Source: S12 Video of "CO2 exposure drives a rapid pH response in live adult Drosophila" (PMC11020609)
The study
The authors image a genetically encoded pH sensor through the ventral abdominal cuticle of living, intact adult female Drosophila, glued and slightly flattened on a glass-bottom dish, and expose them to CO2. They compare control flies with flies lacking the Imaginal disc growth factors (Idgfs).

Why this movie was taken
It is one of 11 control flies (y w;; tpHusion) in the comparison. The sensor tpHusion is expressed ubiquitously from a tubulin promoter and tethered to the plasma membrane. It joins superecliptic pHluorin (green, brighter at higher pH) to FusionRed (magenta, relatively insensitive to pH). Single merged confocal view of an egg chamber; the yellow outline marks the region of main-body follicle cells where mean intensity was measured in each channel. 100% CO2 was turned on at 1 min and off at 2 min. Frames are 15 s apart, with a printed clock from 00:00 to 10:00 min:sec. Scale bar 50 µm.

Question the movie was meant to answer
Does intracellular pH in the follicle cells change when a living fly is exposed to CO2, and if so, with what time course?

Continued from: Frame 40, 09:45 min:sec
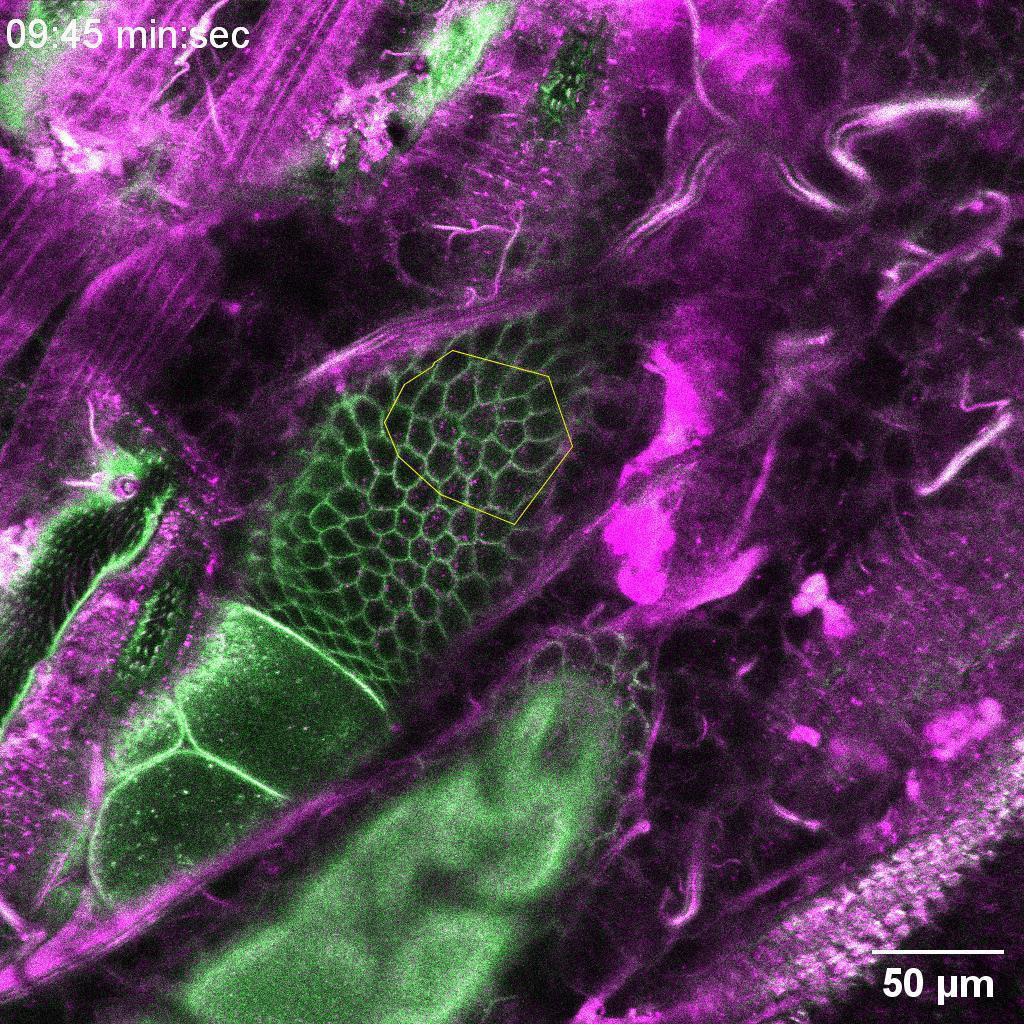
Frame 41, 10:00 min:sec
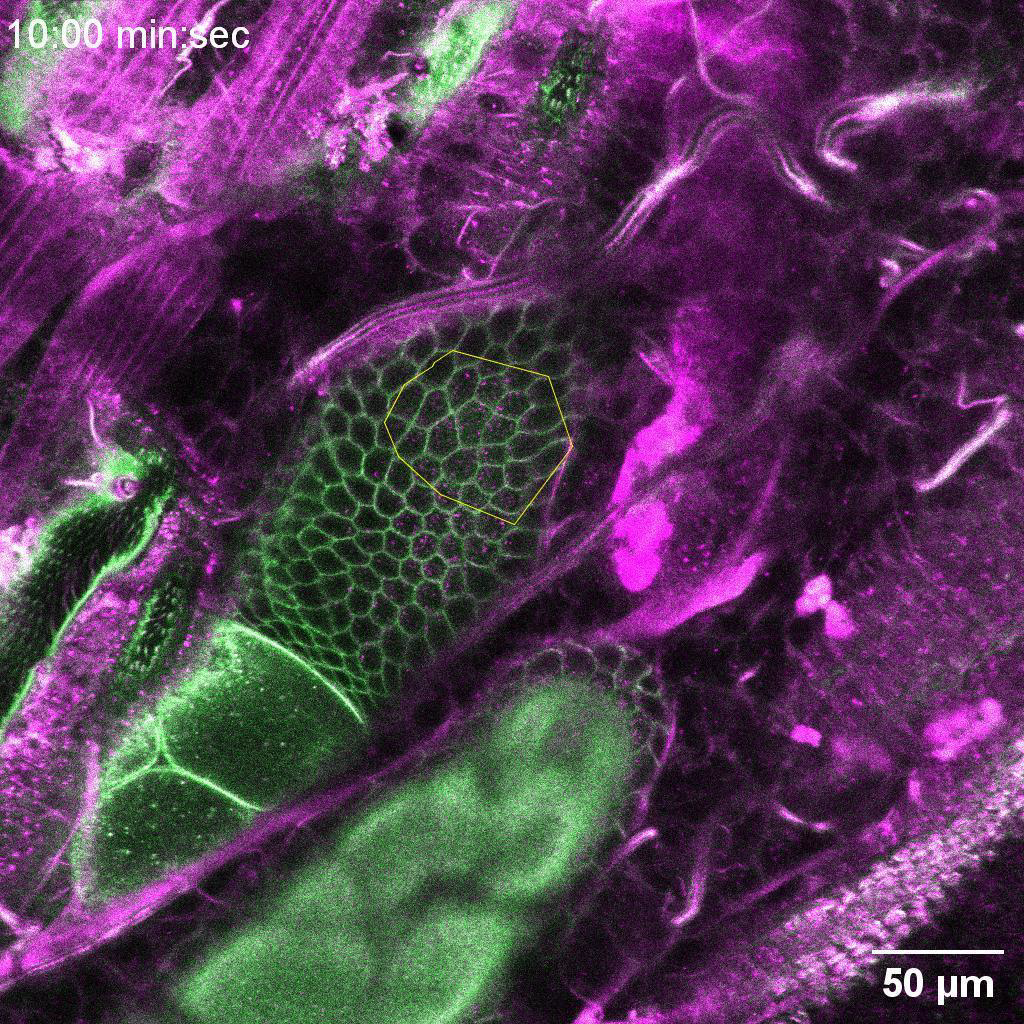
The follicle cells end the movie with their recovered pH intact, eight minutes after CO2 was switched off. pHluorin still leads FusionRed in the narrow cells and nurse cells. The measured region remains paler, but FusionRed-rich puncta are still in view there, which again suggests section depth rather than returning acid.

The measured chamber slides another 10–12 µm toward its nurse-cell end while its neighbour barely moves. The muscle-like band beside it bows outward and uncovers more follicle cells, with the branched probable trachea carried a few micrometres the same way. The chamber probably stretches or pushes the band aside as it moves, although the band's own relaxation could contribute. The FusionRed-rich tissue bends again beside a nearly still neighbour, further weakening simple squeezing.

Overall, CO2 visibly acidifies the epithelium within about 15 s and to its lowest point by 45–60 s. Recovery begins within 15 s of removal and plateaus by about 04:15 in the measured region, slightly later beside the nurse cells. The plateau shows no overshoot: at 07:30, with the chamber back near its starting position, the ratio in the measured region was within about 2% of that at 00:15.

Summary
An egg chamber in a living fly keeps intracellular pH nearly steady until CO2 overwhelms that control. CO2 probably arrives through tracheae, crosses membranes and hydrates, releasing protons that quench pHluorin while FusionRed still marks the membranes. From 00:00 to 00:45 the follicle cells held their balance. At 01:00, as CO2 came on, pHluorin relative to FusionRed had fallen by about a fifth to a third; by 01:15 it was near a third of its starting value, and it reached its low of about a fifth at 01:45–02:00. Nurse cells and the neighbouring chamber acidified in parallel.

Recovery had begun by 02:15, within 15 s of CO2 being switched off. The ratio was back to half its starting value at 03:00, two thirds at 03:15 and nine tenths at 04:00, then levelled off in the measured region by about 04:15. Cells beside the nurse cells and the nurse cells themselves finished by about 05:00. CO2 washout probably drove the early recovery, with acid-base transporters contributing later. The epithelium stayed intact, and the recovered balance lasted to 10:00 apart from paling probably caused by section depth. Muscle repeatedly slid the chambers, sometimes together and sometimes in opposite directions, with a lurch at CO2 onset, stillness late in the exposure and a burst 45 s after its end.

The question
Yes. Follicle-cell pH falls during CO2 and recovers afterwards. The pHluorin/FusionRed ratio drops within 15 s, loses about two thirds by 15 s later, and is near its minimum 45–60 s after onset; FusionRed in the measured region stays within about 10% of its starting level. Recovery starts within 15 s of removal but takes about two minutes to reach its plateau. Acidification is therefore several times faster than recovery.

How far pH falls remains uncertain, because the probe may approach its floor and is not calibrated here. This fly shows no overshoot: the plateau sits about 0–12% below baseline depending on which cells lie under the fixed outline, and at 07:30, with the chamber near its starting position, the ratio matches that at 00:15 within about 2%. FusionRed shows no bleaching that could mask this. Among three other control flies compared the same way, recovery was slower, and two ended roughly 30–40% above baseline, so absence of overshoot is not general. One control fly cannot address Idgfs.

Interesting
1. Nurse cells and follicle cells lose and regain pHluorin with nearly the same time course, despite their very different volumes. Gas delivery and washout may set the pace for the whole ovary, or gap junctions may couple the cells. Confidence is moderate: the brightest nurse-cell membranes saturate at baseline, so the comparison rests on dimmer membrane regions. Blocking carbonic anhydrase or gap junctions in one tissue alone, with calibrated ratios, would test this.

2. Follicle cells beside the nurse cells look more pHluorin-rich than those further posterior, at 00:00 and again after recovery, though they lost at least as large a fraction in CO2. A standing pH gradient is possible, but dye imaging of isolated follicles at stages 9–12 found the opposite, with the anterior centripetal cells more acidic than posterior ones (PMC6588877). Tilt, depth or unequal reporter detection is therefore more likely. Confidence in a true gradient is low. Nigericin clamping in situ should abolish a true gradient but leave an optical one.

3. Neighbouring chambers moved oppositely at 00:30 and 07:15 but together at 03:00 and 06:00, which suggests local sheath contractions plus a shared push. In isolated tracts, ovarioles contract about 12 times and the peritoneal sheath about 6 times a minute, each with its own myogenic rhythm (PMC1526757), so 15 s frames undersample them. Several other control flies also surge at CO2 onset, go still in late exposure and move again after removal, so CO2 probably modulates this motility. Confidence is moderate for the timing and low for the muscle involved. Faster imaging of calcium in ovarian, oviduct and gut muscle, with selective silencing, would separate them.

